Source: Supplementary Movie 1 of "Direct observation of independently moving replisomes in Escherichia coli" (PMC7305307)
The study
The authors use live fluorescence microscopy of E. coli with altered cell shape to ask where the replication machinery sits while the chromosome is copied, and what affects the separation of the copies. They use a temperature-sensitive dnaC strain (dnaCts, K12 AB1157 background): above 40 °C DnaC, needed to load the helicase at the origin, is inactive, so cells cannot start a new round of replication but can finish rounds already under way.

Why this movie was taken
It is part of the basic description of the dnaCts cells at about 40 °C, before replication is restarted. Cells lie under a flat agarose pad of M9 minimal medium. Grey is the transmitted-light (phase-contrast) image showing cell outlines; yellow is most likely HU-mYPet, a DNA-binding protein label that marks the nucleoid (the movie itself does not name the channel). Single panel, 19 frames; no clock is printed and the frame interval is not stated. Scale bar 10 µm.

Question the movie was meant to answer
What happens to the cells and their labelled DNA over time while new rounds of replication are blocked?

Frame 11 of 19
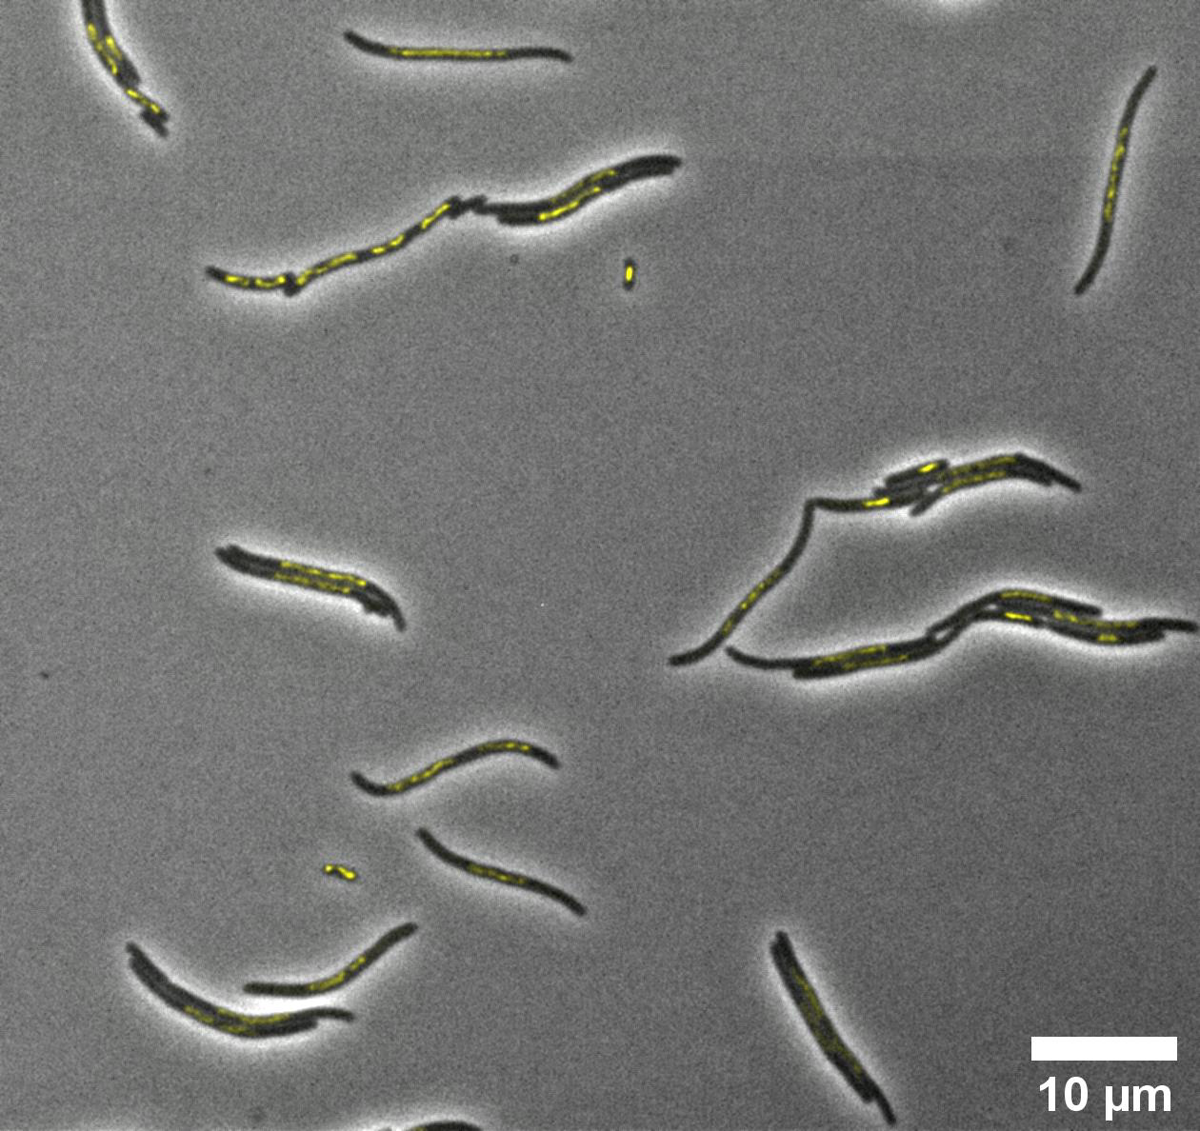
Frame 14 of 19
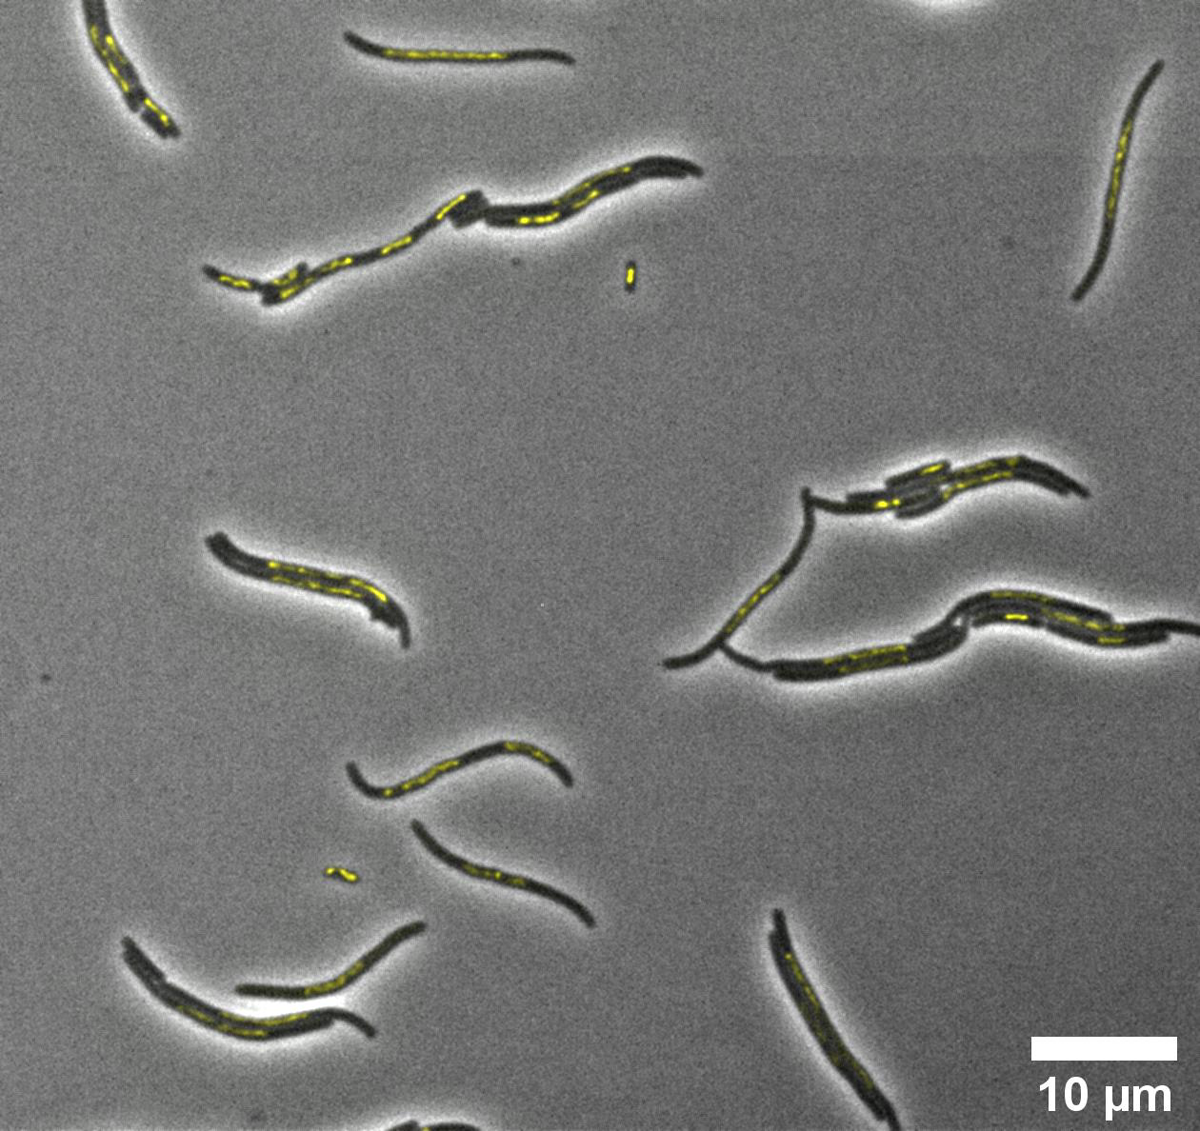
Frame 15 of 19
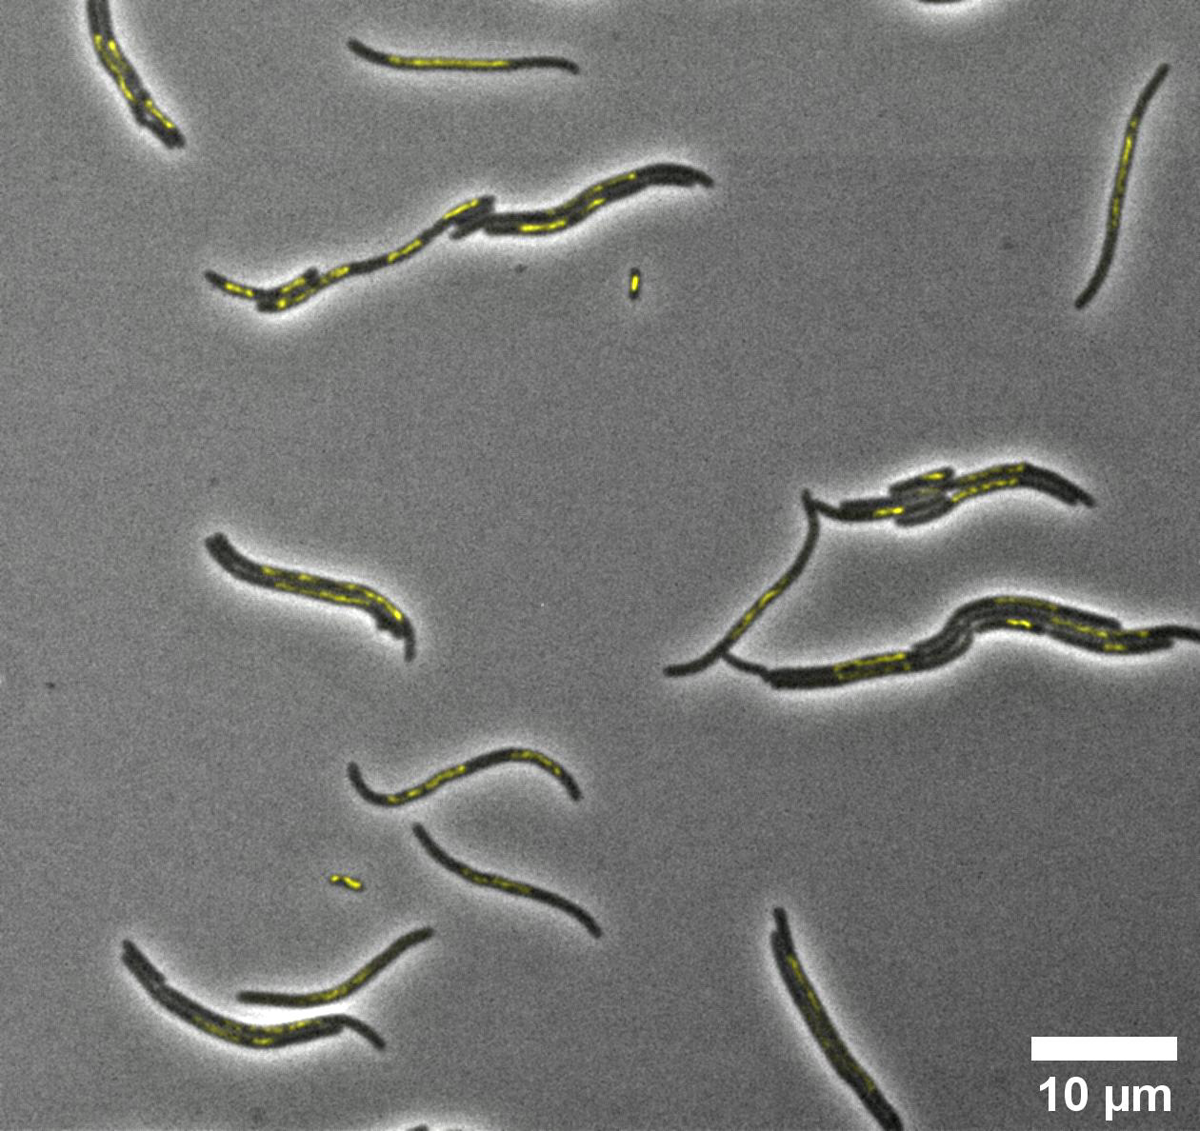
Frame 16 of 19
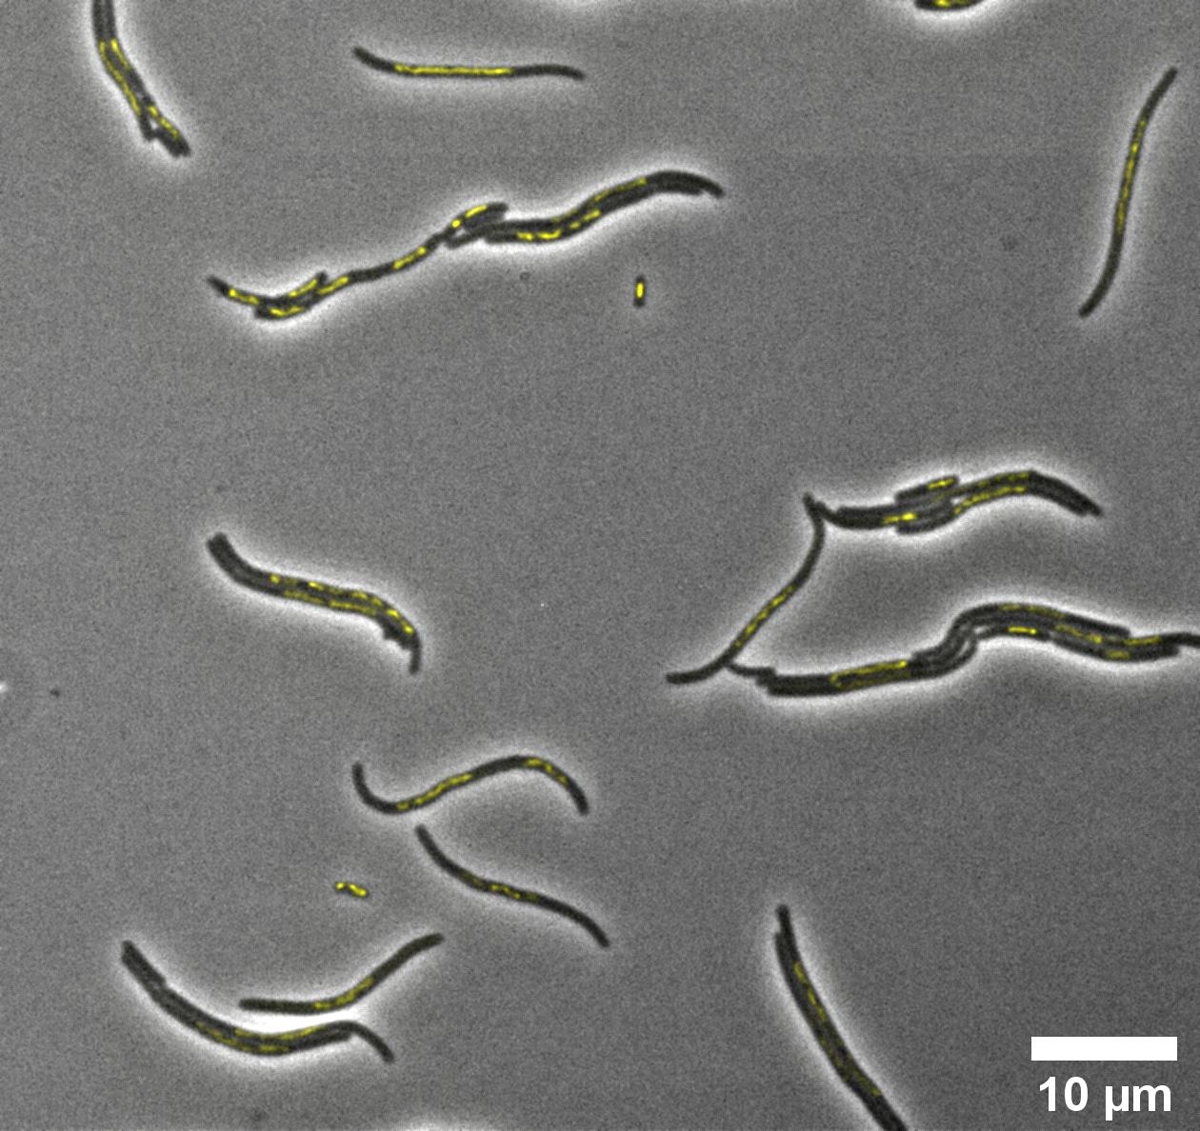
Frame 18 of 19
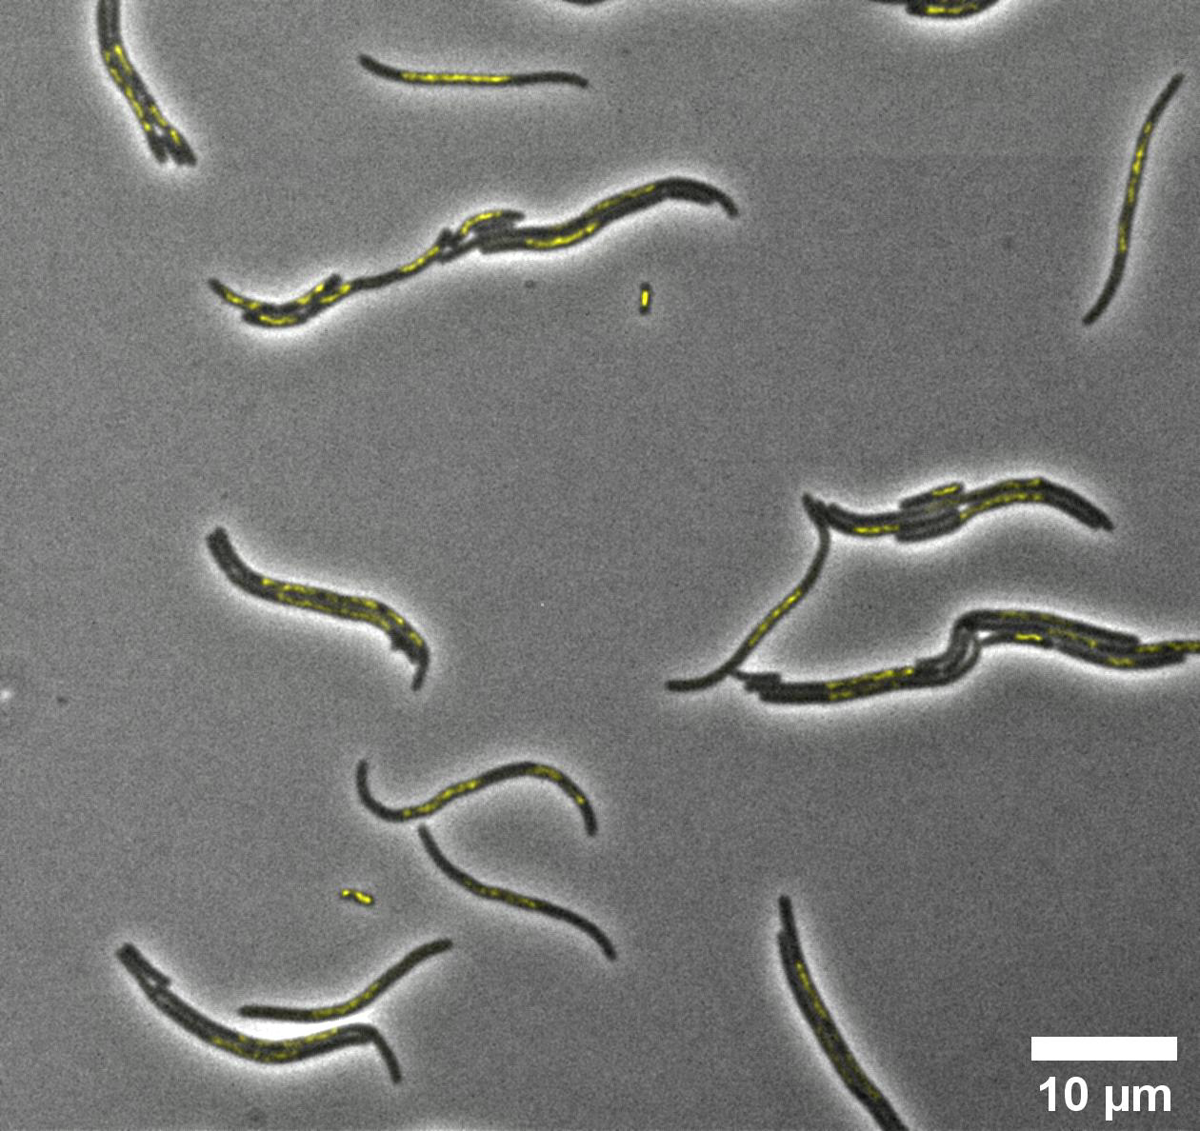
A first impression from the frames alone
The gap between probable sister nucleoids stops widening while the cell keeps lengthening. Seen: the gap opens from about 2 to 3 µm by frame 14, then stays near 3–3.5 µm while the rod continues to lengthen to about 22 µm. If the masses were simply carried apart by uniform wall growth, the gap should keep growing in proportion. Inference: the masses may still be linked by DNA too thin to see, such as an unresolved terminus, or their positions may be set by something other than cell length, such as nucleoid size or crowding. This bears directly on what controls separation in cells of abnormal shape.

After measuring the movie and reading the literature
Separating DNA masses stall while one cell lengthens
In one elongating bacterium the two DNA masses move apart quickly, then almost stop separating while the cell lengthens by another quarter; the cause was not tested.

What could not be tested comes first. The cause of the stall needs ori, ter, replisome or ribosome labels and many two-mass cells. This movie has none of these labels, and the stall is seen in 1 of 3 rods with a measurable gap. No other movie could be used.

One idea of bacterial chromosome separation is that wall growth carries the copies apart. In this movie of dnaC(ts) cells, one undivided rod forms two DNA masses while lengthening. Traced along its curved axis, it shows a gap from frame 9. Until frame 13 spacing grows from 4.8 to 7.4 µm, about 0.8-0.86 µm per µm of cell length. From frame 14 to 19 the rod lengthens from 17.8 to 22.6 µm but spacing only from 7.55 to 8.0 µm; proportional stretching would give 9.6 µm. Slow centroid spacing holds at six thresholds; the flat gap fails at the highest, where it still widens. So the reader's observation is real, and simple carriage by uniform wall growth does not fit this rod. Wall growth itself was not marked: some bends keep their fractional positions, others jump.

Why it stalls is inference. HU label rises up to frame 14 and then levels off. In frames 1-9 it rises most in the two rods that form lasting separate masses, and by -10 to +23% in five others. This fits spacing that follows DNA amount. Three measurements speak against it: the slowing starts at frame 13, before the plateau; HU later rises in 3 of 5 other rods without lasting separation; and the right-hand rod opened a gap with nearly flat HU. I put this explanation at 40%. The masses are also unequal, about 2:1, so they may not be two single sisters.

A residual DNA link is the main rival. Gap-centre label exceeds cap label in frames 10-18, and a lobe in the right-hand rod separated and came back. But the gap minimum falls below the caps at frame 13, and blur was not ruled out. Pushing by cytoplasm building up in the left cap, which nearly doubles, is also open.

The paper uses this movie for single-chromosome cells and plots nucleoid length, not spacing. The nearest opened paper, PMC12187137, already argues that nucleoid separation does not depend on wall growth. What remains new is one measured near-stall in one dnaC(ts) rod: a new case of a known kind.

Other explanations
1. Residual DNA link, about 27%. Test needed: ter label or topoisomerase IV / FtsK loss; cannot be run here. For: gap centre reads 2.7-4.5 versus 0.4-1.4 in the caps (f10-18); the right-hand rod's lobe separated to 1.7 µm and returned. Against: the gap minimum falls to 0.3 at f13, below the caps; the signal is about 5% of the nucleoid peak and may be blur from two flanks; a blur control was not run.

2. Crowders or ribosomes building up in the left cap and pushing the left mass inward, about 20%. For: that cap nearly doubles, the right hardly changes. No ribosome label, so untested.

3. Bending, contact or a change in conditions at the field shift, about 8%. Contact comes only at f17-19; the slowing starts at f13-14, before the shift at f15, but frames 15-19 supply most of the late slope.

4. Measurement artefact, about 5%. Six thresholds and centroids agree; the 45% gap slope is the exception.

5. Carriage by uniform wall growth: not supported in this 1 rod (expected 9.6 µm, seen 8.0; early slope about twice the proportional one). This assumes uniform wall growth, which has no direct marker. Three curvature zero crossings keep near-constant fractions from f14 to f19 (0.38/0.38, 0.48/0.47, 0.53/0.53), but the curvature extremes jump (kmin at 0.13 to 0.20 of length, kmax at 0.94 to 0.76), and bends are not fixed wall marks.

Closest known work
Nearest opened: PMC12187137 (passages). It argues that polysomes, not wall growth, move nucleoids, that rifampicin halts sister separation, and that nucleoids in some filamenting cells split, fuse or change direction. Same: separation uncoupled from elongation. Differs: strain and perturbation. What is left as new: only the measured near-stall of two unequal masses in a single dnaC(ts) rod.

PMC7305307 (source, opened): nucleoid size versus length, and cited size saturation, not spacing.

PMC11205073 (passages): unpublished nalidixic acid data suggesting that DNA synthesis is required for segregation along the long axis; locus-level.

PMC10143432 (passages): dnaX(ts) filaments whose nucleoid is pulled into lobules; resembles the lobe in the right-hand rod.

PMC10020239 (passages): widened dnaC cells, no spacing data found.

Source reference 19 was not found in the searches and not opened. From memory it puts two nucleoids at quarter positions (spacing near L/2); this is a lead, not a test, and it could already cover this case.

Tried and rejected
Division at the gap: no constriction. Stall only from masses spreading inward: rejected by centroid spacing. A common display gain or bleaching change as the source of the HU rise: rejected, because rods in the same frames differ. Contact with the neighbour as the start of the stall: too late. Debris as intensity reference: unusable, drift moves objects in and out of the boxes. Curvature extremes as landmarks: unstable. A repeat of the stall: not found in the other 2 rods with a gap. The filament kept widening (3.75 to 7.17 µm) but was followed only to 18.4 µm before its track merged, and its three masses were lumped into two groups, so it neither repeats nor refutes the stall. Not run: blur control for the gap signal.

